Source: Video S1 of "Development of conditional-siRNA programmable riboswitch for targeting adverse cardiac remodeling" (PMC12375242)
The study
The authors design a conditional siRNA (Cond-siRNA), a three-strand RNA construct meant to silence the calcineurin gene Ppp3ca only in cells containing Nppa mRNA, a transcript linked to heart muscle stress. They test it in cultured cells, including neonatal rat ventricular myocytes (NRVMs) isolated from day-1 Wistar rat pups.

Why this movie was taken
It belongs to the uptake experiments. Living NRVMs were filmed one week after transfection with dye-labelled Cond-siRNA. Red is the dye on the construct (Alexa Fluor 546 in the results text, 594 in the methods); it marks the RNA construct, not a cell structure, and does not report whether the construct is activated. The methods describe live imaging on a ZOE Fluorescent Cell Imager with DAPI as nuclear stain, but only red is apparent in the two frames checked. Single panel, 212 frames; frame interval and total duration are not stated. Scale bar 100 µm. The construct version and any drug treatment for this movie are not stated.

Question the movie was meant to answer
Is labelled Cond-siRNA taken up in the NRVM culture, how is the red signal distributed, and what do the cells do during filming?

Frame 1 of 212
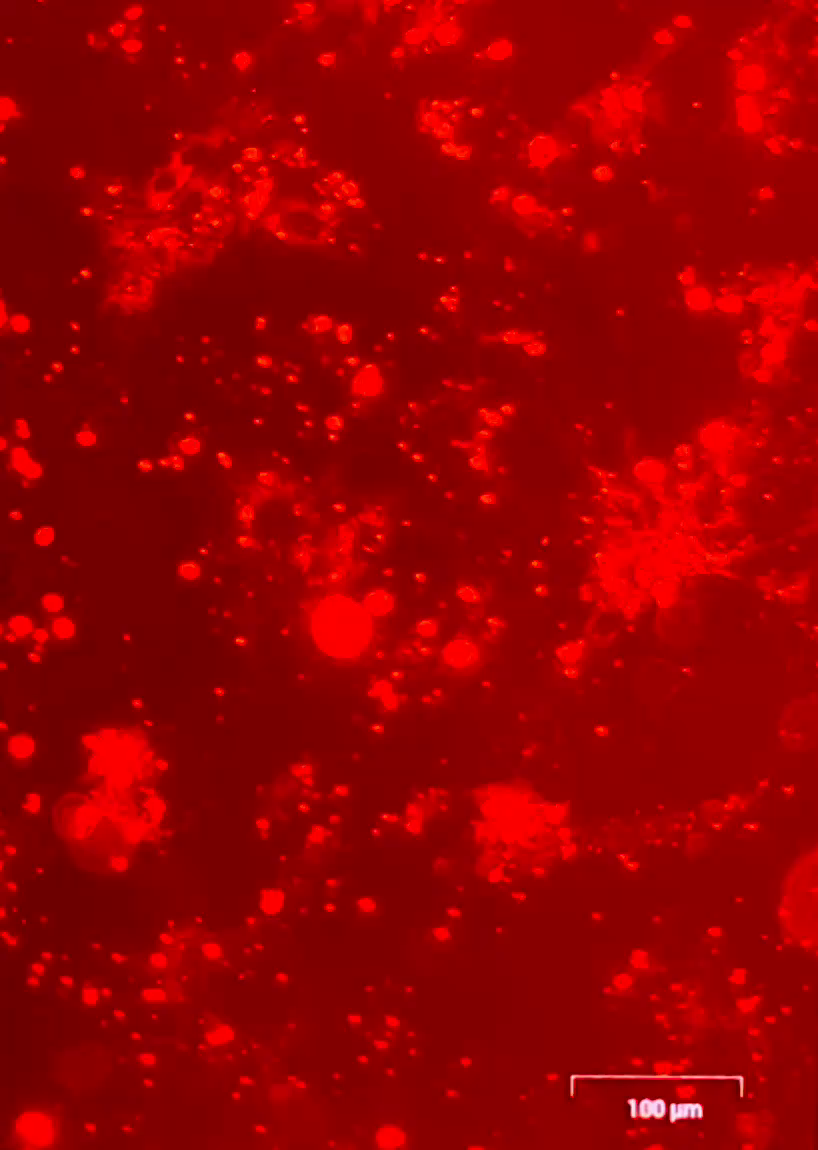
These are neonatal rat ventricular myocytes, which in culture attach, spread, couple through gap junctions and often beat spontaneously as calcium transients drive their sarcomeres; such preparations usually also carry some fibroblasts. A week earlier they received Cond-siRNA, in which Nppa mRNA should bind a sensor strand and free an siRNA against Ppp3ca, the calcineurin catalytic subunit that promotes hypertrophic signalling. Transfected RNA generally enters by endocytosis, and most stays trapped in endosomes and lysosomes, with little reaching the cytosol where it could meet Nppa mRNA (PMC12217163). The dye reports where the label is, not whether the switch has opened.

One week on, the culture still holds abundant label, mostly as discrete puncta rather than an even cytosolic fill. In places puncta and haze surround dark ovals roughly 10-28 µm across. The smaller ones are probably nuclei ringed by label-loaded vesicles, which would fit uptake; the largest is big for one nucleus and may be a label-free part of a cell. Many spots, several micrometres wide even allowing for blur, are large for single endosomes and could be vesicle clusters, debris or extracellular complexes. The smooth sphere about 35 µm across, the pale ring-shaped bodies beside the clumps and the ragged clumps themselves may be rounded or dying cells, or aggregates. Without a membrane or myocyte marker, neither cell type nor internalisation is settled, and beating cannot be judged from one frame.

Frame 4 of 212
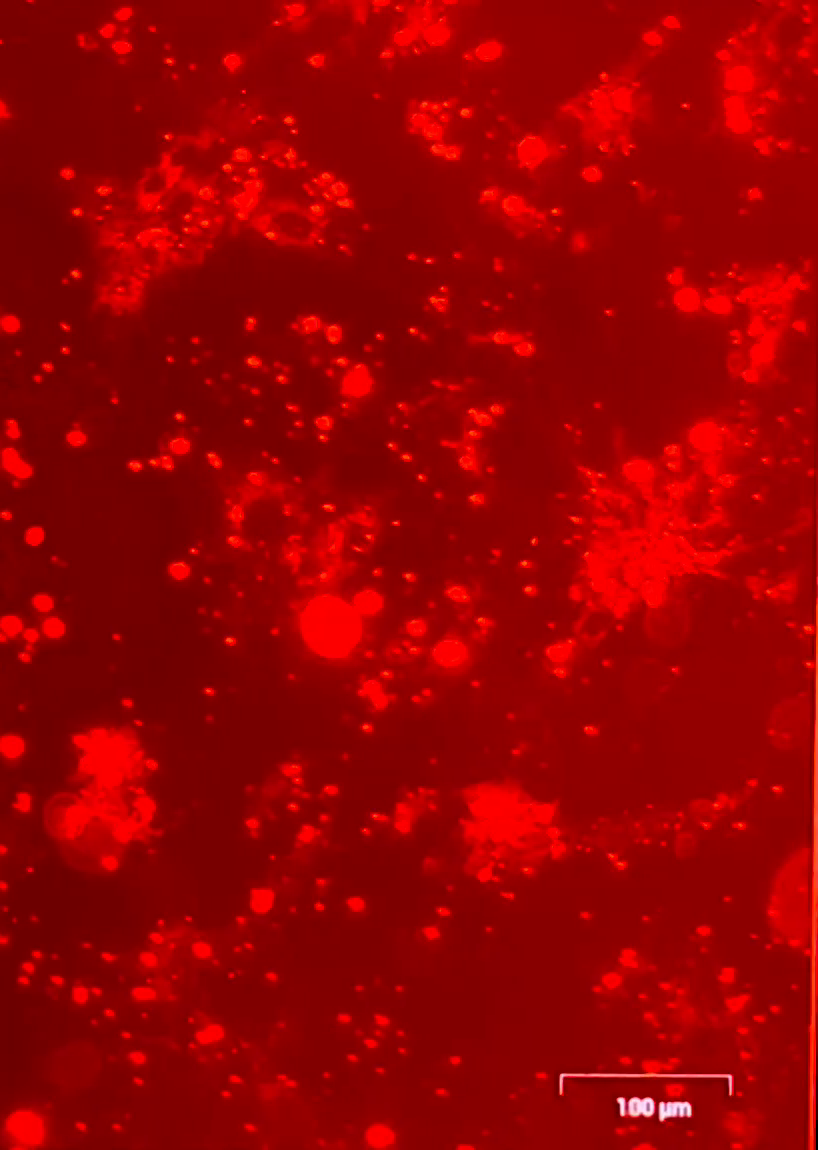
The culture shows no contraction and no redistribution of label over these frames, but they are too few to say anything about its physiology. The picture is renewed only about once every 11 frames and no renewal falls here, so the frames probably show the cells at one and the same moment. Puncta, label-ringed dark ovals and ragged clumps keep their spacing, and the one common sideways shift also carries the scale bar, so it belongs to the recording and not to a twitch.

This stillness therefore does not mean the myocytes are quiescent. Cultured neonatal myocytes can beat slowly, about once every 4 s in one preparation (PMC1950081), so even a longer view could fall within one relaxed phase. A beat should appear as neighbouring puncta being pulled together and then recoiling while the scale bar stays fixed relative to the rest of the field.

Whether the label is held in cells, stuck to the dish or free to drift cannot be told yet, and internalisation remains unsettled.

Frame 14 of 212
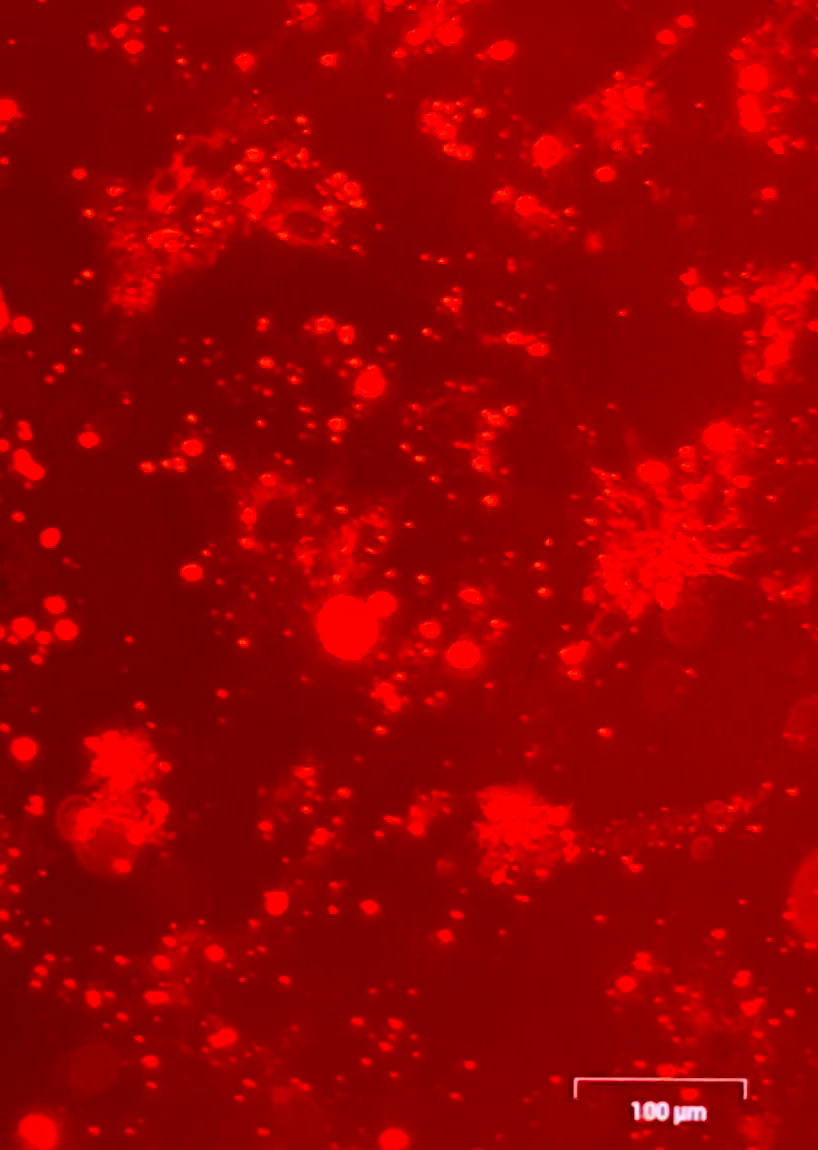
The culture now separates into two pools: most label stays put, while several rounded bodies shift together in one direction. The large smooth sphere moves about 2.5 µm toward its small bright neighbour, and the isolated round body to its left, the round body in the upper part of the culture and the pale ring-shaped body beside the spiky clump each move about 1.5-2 µm the same way. Nearby puncta and the label-ringed dark ovals keep their places to within a few tenths of a micrometre once the drift shared with the scale bar is discounted.

The whole offset appears at once because the picture is renewed only once in this interval, so the jump is not itself evidence of a sudden tug. A myocyte twitch would also displace the puncta around it, whereas here separate bodies far apart move alike. They are probably loosely attached or suspended, as rounded or dying cells and aggregates would be, and carried by gentle flow of the medium, although one step cannot exclude other causes.

The rest of the label remains anchored, which fits retention in or on attached cells, but label stuck to the dish would look the same.

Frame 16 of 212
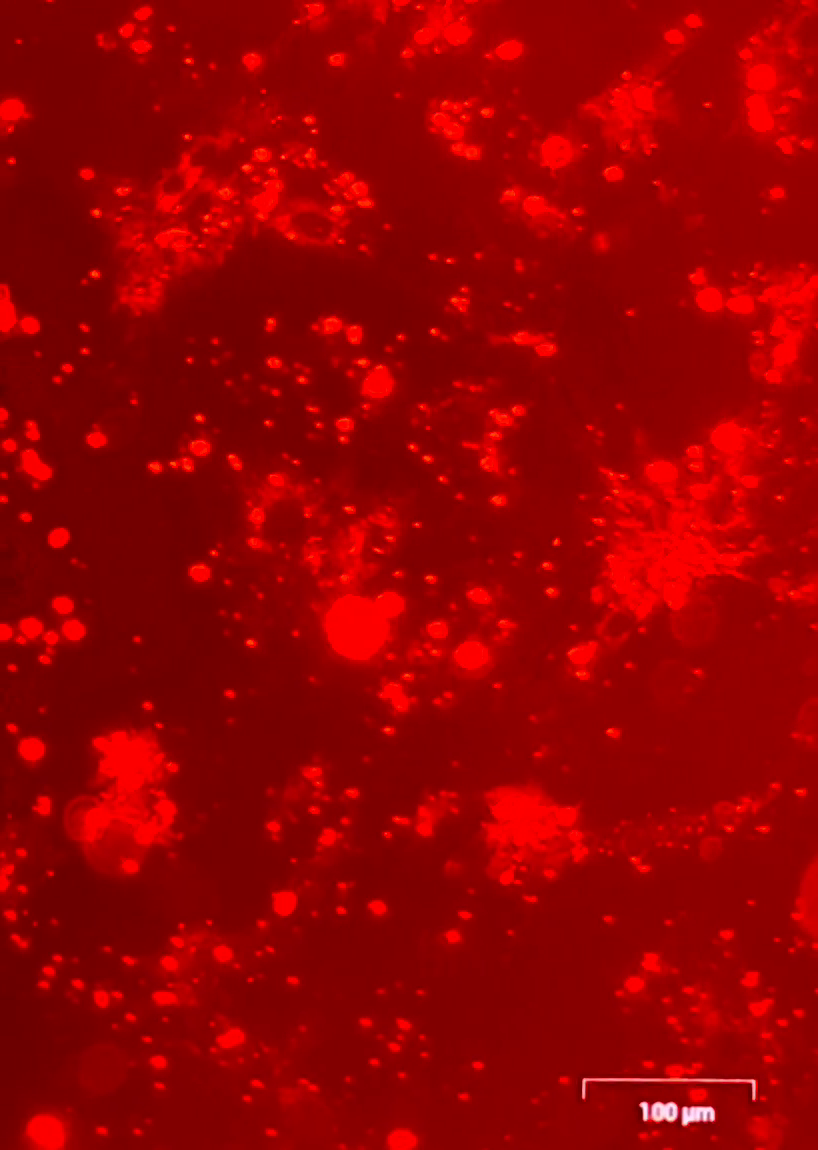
The culture shows no change over these two frames, and none would be expected: the picture is not renewed between them, so they most likely repeat one moment. Puncta, label-ringed dark ovals, ragged clumps and the large smooth sphere all move together with the scale bar, which belongs to the recording rather than to the cells.

The sphere's unchanged spacing from its bright neighbour therefore neither confirms nor weakens the slow drift of the rounded bodies, and the absence of a pull toward a common point says nothing about whether the myocytes beat. The unchanged puncta remain compatible with label held in endosomes and lysosomes, but equally with complexes stuck to cells or dish.

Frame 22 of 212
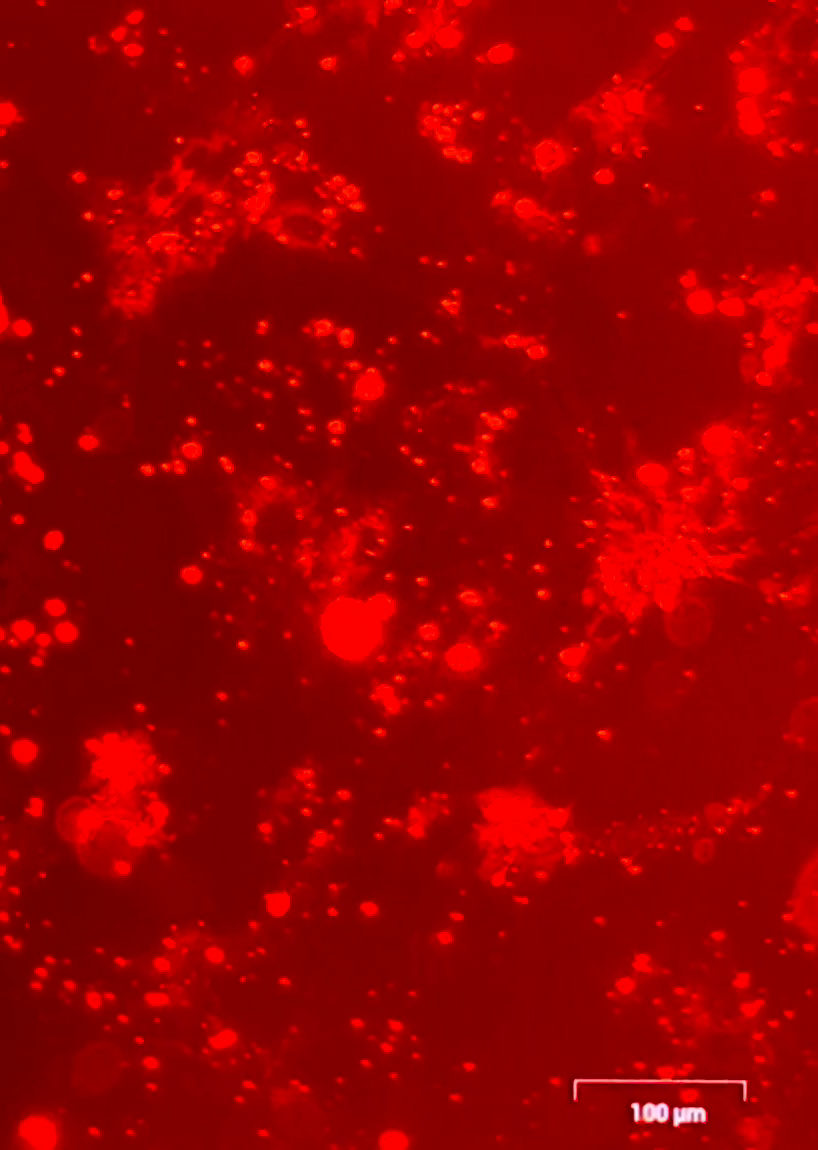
The same rounded bodies take another shared step while the anchored label stays mechanically quiet. Relative to adjacent puncta, the large smooth sphere moves about 2 µm closer to its small bright neighbour, and the isolated round body to its left, the upper round body and the ring-shaped body beside the spiky clump each move about 1.5-2 µm with the same heading as before and without recoil. Again the shift arrives with a single renewal of the picture, so its apparent suddenness is not a tug.

A repeated one-way step shared by separate bodies favours loosely held material carried by slow flow in the medium over a pull from a myocyte beneath one of them, which should reverse and take nearby puncta with it. No group of puncta is drawn together and released, as it would be in a shortening myocyte.

The anchored label is neither spreading into the cytosol nor visibly travelling between cells, so internalisation and beating both remain unproven.

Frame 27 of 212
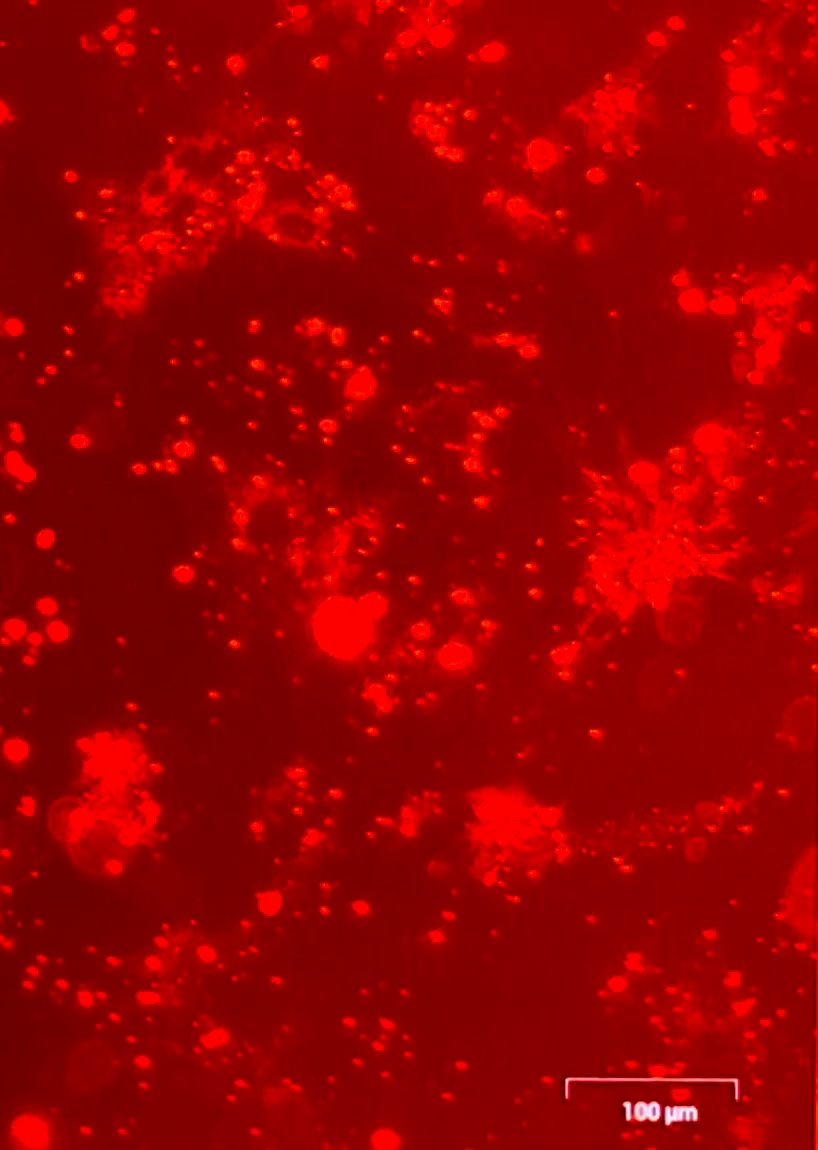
The culture shows no resolvable change, and the rounded bodies also stay where they were. The picture is not renewed within these frames, so they probably show one moment of the culture; the pause in the large smooth sphere's approach to its small bright neighbour is no evidence that it has stopped or is firmly attached.

Puncta, label-ringed dark ovals and ragged clumps keep their spacing once the drift shared with the scale bar is discounted, and the spiky clump keeps its radiating outline, but cell protrusion, vesicle transport and a beat could not have been seen here in any case. The steady puncta fit slow-moving, label-loaded lysosomes, but stuck extracellular complexes would look the same.

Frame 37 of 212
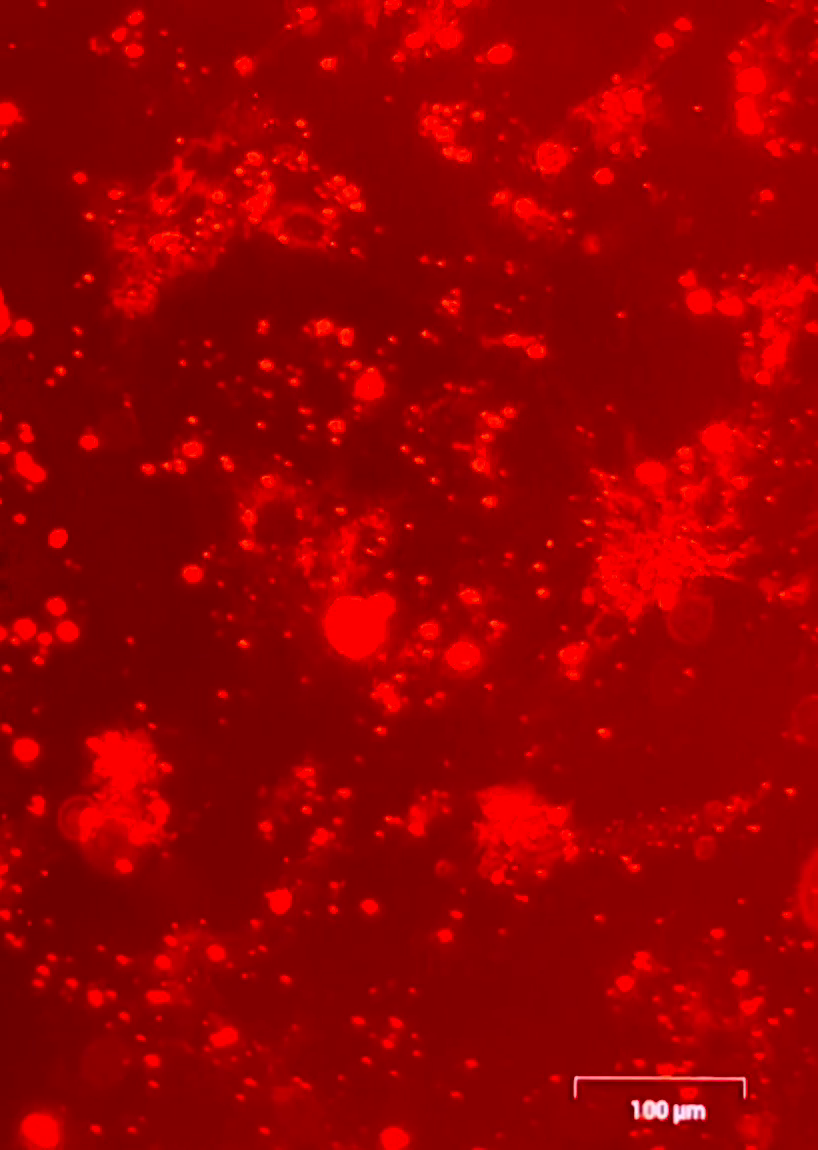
The rounded bodies drift on past the anchored label. Relative to nearby puncta, the large smooth sphere advances about 2 µm toward its small bright neighbour, and the notch between them narrows. The isolated round body to its left, the upper round body and the ring-shaped body beside the spiky clump move about 2 µm the same way, while the small cluster just below the isolated body stays put. The step comes with the one renewal of the picture in this interval, again without recoil.

A shared one-way slide fits loosely attached or suspended material, probably rounded cells or aggregates carried by gentle movement of the medium. A myocyte twitch should displace neighbouring puncta too, then let them return.

Label around the dark ovals and in the spiky clump keeps its arrangement, so it is more firmly held. This points to at least two pools of label, but does not show which is intracellular.

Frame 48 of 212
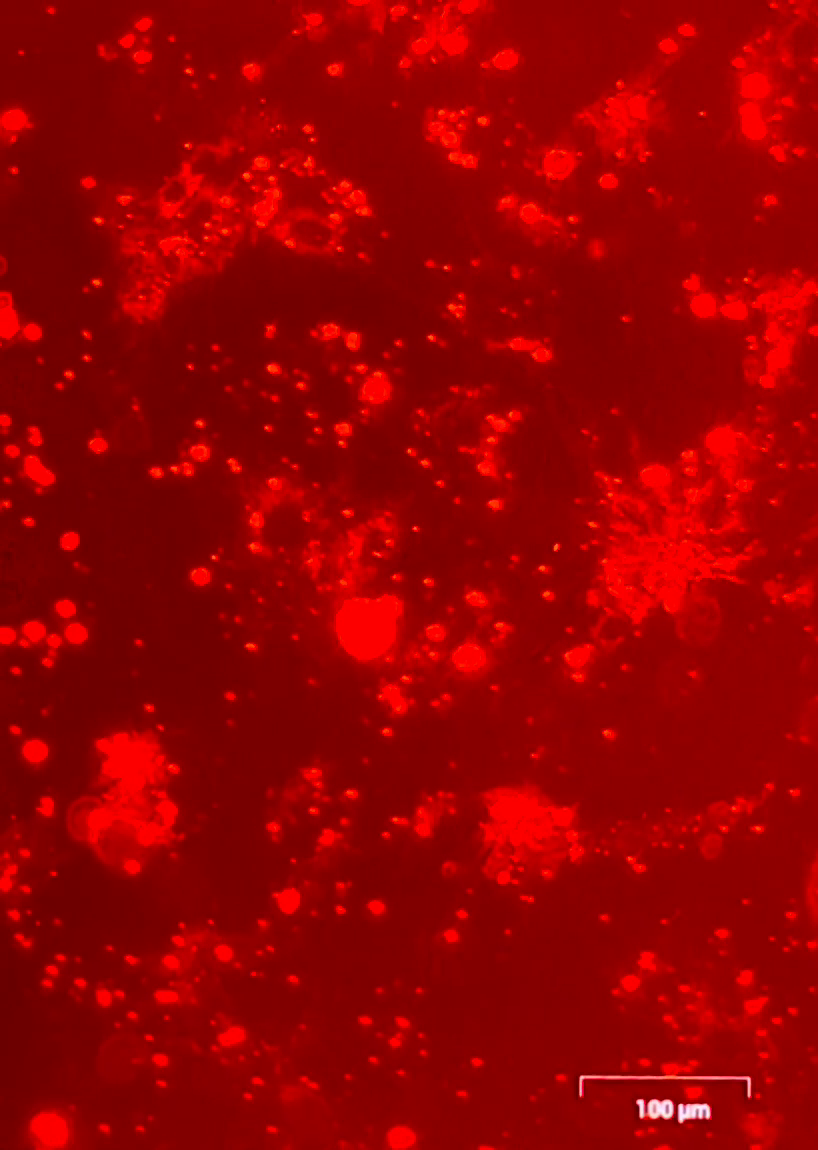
The large smooth sphere keeps creeping toward its small bright neighbour, closing by about another 2.5 µm with no recoil, so the notch between them has almost gone. Puncta, label-ringed dark ovals and the spiky clump keep their arrangement, once the drift and slight shrinkage shared with the scale bar are discounted. This persistent one-way slide argues against a beating myocyte underneath, which should pull surrounding label and release it. The sphere is probably a rounded, dying cell or an aggregate lying loosely above the attached layer. Its overlap with the neighbour may be only one body passing above the other, not engulfment or fusion.

The isolated round body to its left and the upper round body move just under 2 µm and the ring-shaped body beside the spiky clump about 2.5 µm in nearly the same direction, which supports a shared flow. A bright speck only about 5 µm across, near the spiky clump, goes the same way but covers no more than about 1 µm. Larger bodies reach higher into moving medium, where flow past a surface is faster, so this difference would fit passive carriage.

The anchored label still shows no resolvable contraction or vesicle transport, leaving uptake unproven.

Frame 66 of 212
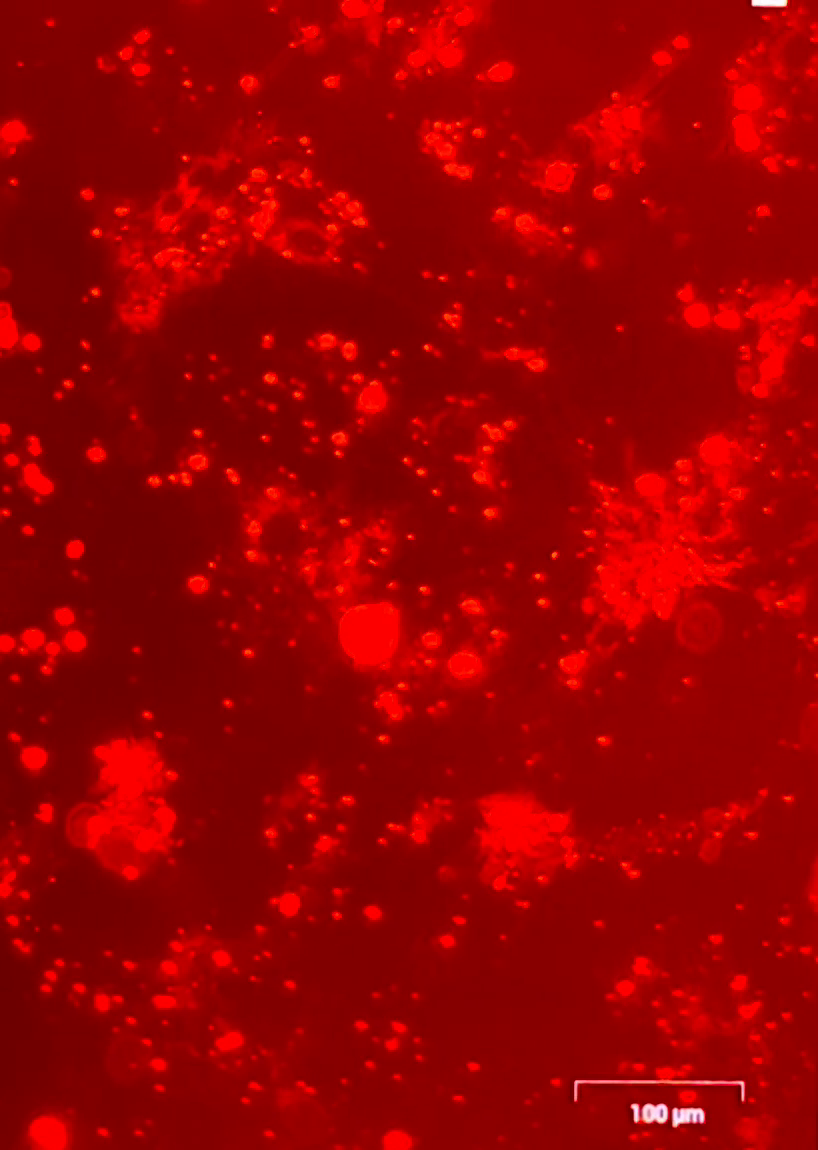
Several rounded bodies are moving past the anchored label, probably as loosely attached or suspended material carried by slow flow in the medium. Relative to adjacent puncta, the large smooth sphere advances about 4 µm and now largely overlaps its small bright neighbour. The isolated round body to its left, the upper round body and the faint ring-shaped body beside the spiky clump move by about 3.5-5 µm in a similar direction. Separate bodies far apart move together and without recoil. Crawling cells would be unlikely to keep one heading, and a myocyte twitch should reverse. These bodies may be rounded, dying cells or label-bearing aggregates.

The puncta around the dark ovals keep their arrangement and show no resolvable contraction. They are held against whatever moves the rounded bodies, which fits label in or on attached cells, but complexes stuck to the dish would resist too. Uptake therefore remains plausible rather than shown.

